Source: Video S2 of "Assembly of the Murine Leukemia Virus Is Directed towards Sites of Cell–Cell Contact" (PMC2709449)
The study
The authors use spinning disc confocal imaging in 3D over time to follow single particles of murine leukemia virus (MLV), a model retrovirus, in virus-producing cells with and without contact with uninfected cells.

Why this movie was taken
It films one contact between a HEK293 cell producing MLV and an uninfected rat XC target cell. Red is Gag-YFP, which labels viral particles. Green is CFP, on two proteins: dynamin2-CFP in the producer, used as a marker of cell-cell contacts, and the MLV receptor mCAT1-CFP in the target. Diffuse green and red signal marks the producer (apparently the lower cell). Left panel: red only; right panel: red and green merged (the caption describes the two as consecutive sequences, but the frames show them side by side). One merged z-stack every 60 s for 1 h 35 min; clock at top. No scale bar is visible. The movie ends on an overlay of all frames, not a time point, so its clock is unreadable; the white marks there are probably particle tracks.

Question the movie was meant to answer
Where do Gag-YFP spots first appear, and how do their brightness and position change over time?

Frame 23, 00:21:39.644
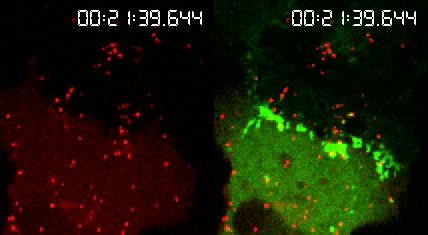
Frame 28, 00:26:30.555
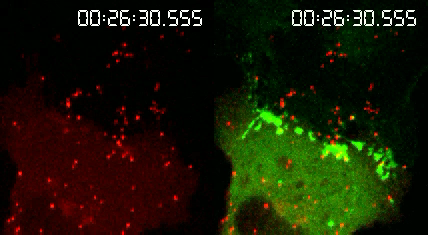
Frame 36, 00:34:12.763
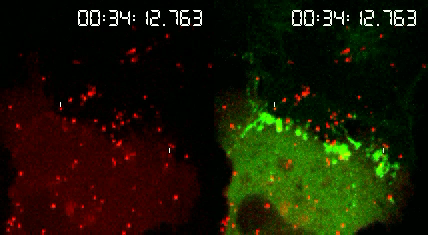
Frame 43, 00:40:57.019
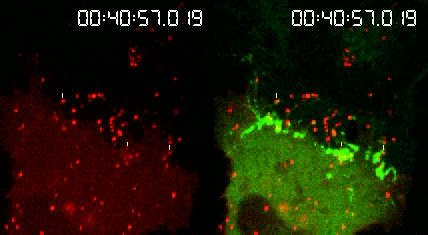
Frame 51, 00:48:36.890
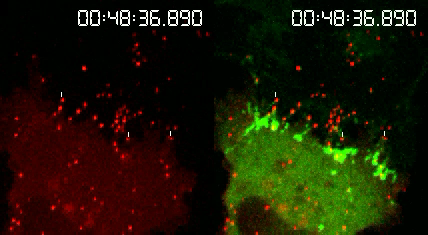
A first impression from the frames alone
Gag builds up de novo at the contact edge, then each finished particle is handed to the target. Seen: at several sites where no distinct spot existed, faint Gag appears on or just beyond the CFP edge, brightens over minutes with little movement, levels off, and only then moves into the target. The clearest cases are the unmarked end-patch spot at 27-31 min and the central spot at 56-65 min. Known: thousands of Gag copies must collect to make a particle, so growth in place fits assembly, while an already bright arrival fits transport. Inference: the producer directs assembly toward the adhesive contact instead of only capturing particles made elsewhere. This would make cell-to-cell spread a polarised assembly process. A spot rising through the merged stack could mimic some of the brightening.

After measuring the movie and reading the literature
Virus particles grow where two cells touch
Where a virus-making cell touches an uninfected cell, new virus spots brighten over several minutes and move towards the uninfected cell, which is the source paper's own headline result, although many spots already move while still brightening.

A retrovirus could build particles anywhere and gather them at a contact, or build them at the contact. The first reader saw the second. In the pixels the growth is real; the neat order of events is not.

Three of three traced spots brighten from near background. One end-patch spot climbs from 157 at frame 23 to 1178 at frame 29. Its neighbour climbs from 217 to 1444 over frames 21-28, holds about eight minutes, then moves steadily. The central spot, the authors' particle D, rises from 112 at frame 57 to about 2100 at frames 67-68. Drift in these windows is at most 0.7 px. Only D starts inside my strict CFP mask; the end spots start 5-9 px beyond bright CFP.

'Levels off, and only then moves' fits clearly one of the three. D about doubles while moving. Automatically, 5 of 6 gradual contact starts moved at least 5 px before reaching 80% of peak, against 4 of 16 elsewhere, but S3 does not show that contrast. Three of those six had a bright spot close by beforehand, so arrival or mislinking cannot be ruled out for them. Abrupt starts were also common.

Start density favours the contact: 6 of 22 starts, 2.9-5.1-fold per area in the main movie, and 9 of 30, 2.1-2.9-fold across masks in S3, which is the same contact. In S9, with tail-intact Env, only nine starts were found and the result depends on the mask. S10, with tail-less Env, shows no enrichment, but my S9 and S10 counts do not differ significantly (p 0.63; 0.067 with a loose S9 mask). The mechanism therefore rests on the authors, not on me. I could not test depth because the stacks are merged.

The authors' data are much stronger. For this contact they count 44 of 52 starts in contact, 14.7- to 54.5-fold. Across 14 contacts they find 6- to 65-fold. Removing the Env tail gives 0.21-1.21-fold against 7.7-43-fold. Assembly takes about 15 minutes with or without contact. Figure 4 plots this movie, with YZ slices, and its curves show distance rising before peak brightness in several particles.

So the reading is right in substance, and is the title of its source paper. HIV-1 work describes synapse-directed assembly too. Nothing beyond a weak remark on overlap of growth and movement is left as new.

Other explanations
Particles arriving already built (paper's Model I, sideways capture): about 0.05 as main source. For: 3 of 6 automatic contact starts had a bright spot within 12 px just before, and abrupt starts are common. Against: none of the 3 traced spots shows an incoming bright spot, and 5 of 16 starts elsewhere also had such neighbours, so crowding may explain it.
Full particles rising from another depth: about 0.05. For: merged stacks, and S1 particle A moves from the glass face to the dorsal face. Against: a full merge should change little with depth; the authors' XYZ/YZ data.
CFP bleed, scaling or drift: about 0.02. Against: CFP falls while red rises under D; drift at most 0.7 px in the growth windows.
Retraction or a moving filopodium carrying the spot while it grows is compatible with the main reading and may explain the early motion.

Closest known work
PMC2709449 (opened): the source; same movie, same claim and sequence, with counts and mutant. Left as new: only the remark that growth and outward movement overlap, and even that is visible in its Fig 4D.
PMC6334456 (opened, passages): HIV-1 T-cell synapse, contact recruits virus assembly; different virus and cells.
PMC4270788 (opened, passages): review, the adhesive junction as focal point for de novo HIV-1 assembly.
PMC5068534 (opened, abstract passage): HIV-1 preferentially assembles at the synapse.
PMC8778169 (search abstract only): HIV-1 Env-tail residue needed to recruit Gag and Env to contact.

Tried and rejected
Automatic track of the central site locked onto a permanent spot near (124,160); replaced by a hand-guided track. First detection script returned nothing. A contact mask set by CFP spread was far too small (118 px in the main movie, 17 px in S3) and gave 8.6-fold and 0-fold; dropped. Colour counting of the blue crosses in S3 was too sparse. My own S9 v S10 mutant comparison failed to reach significance. Speeds in micrometres not given because pixel size was not settled.

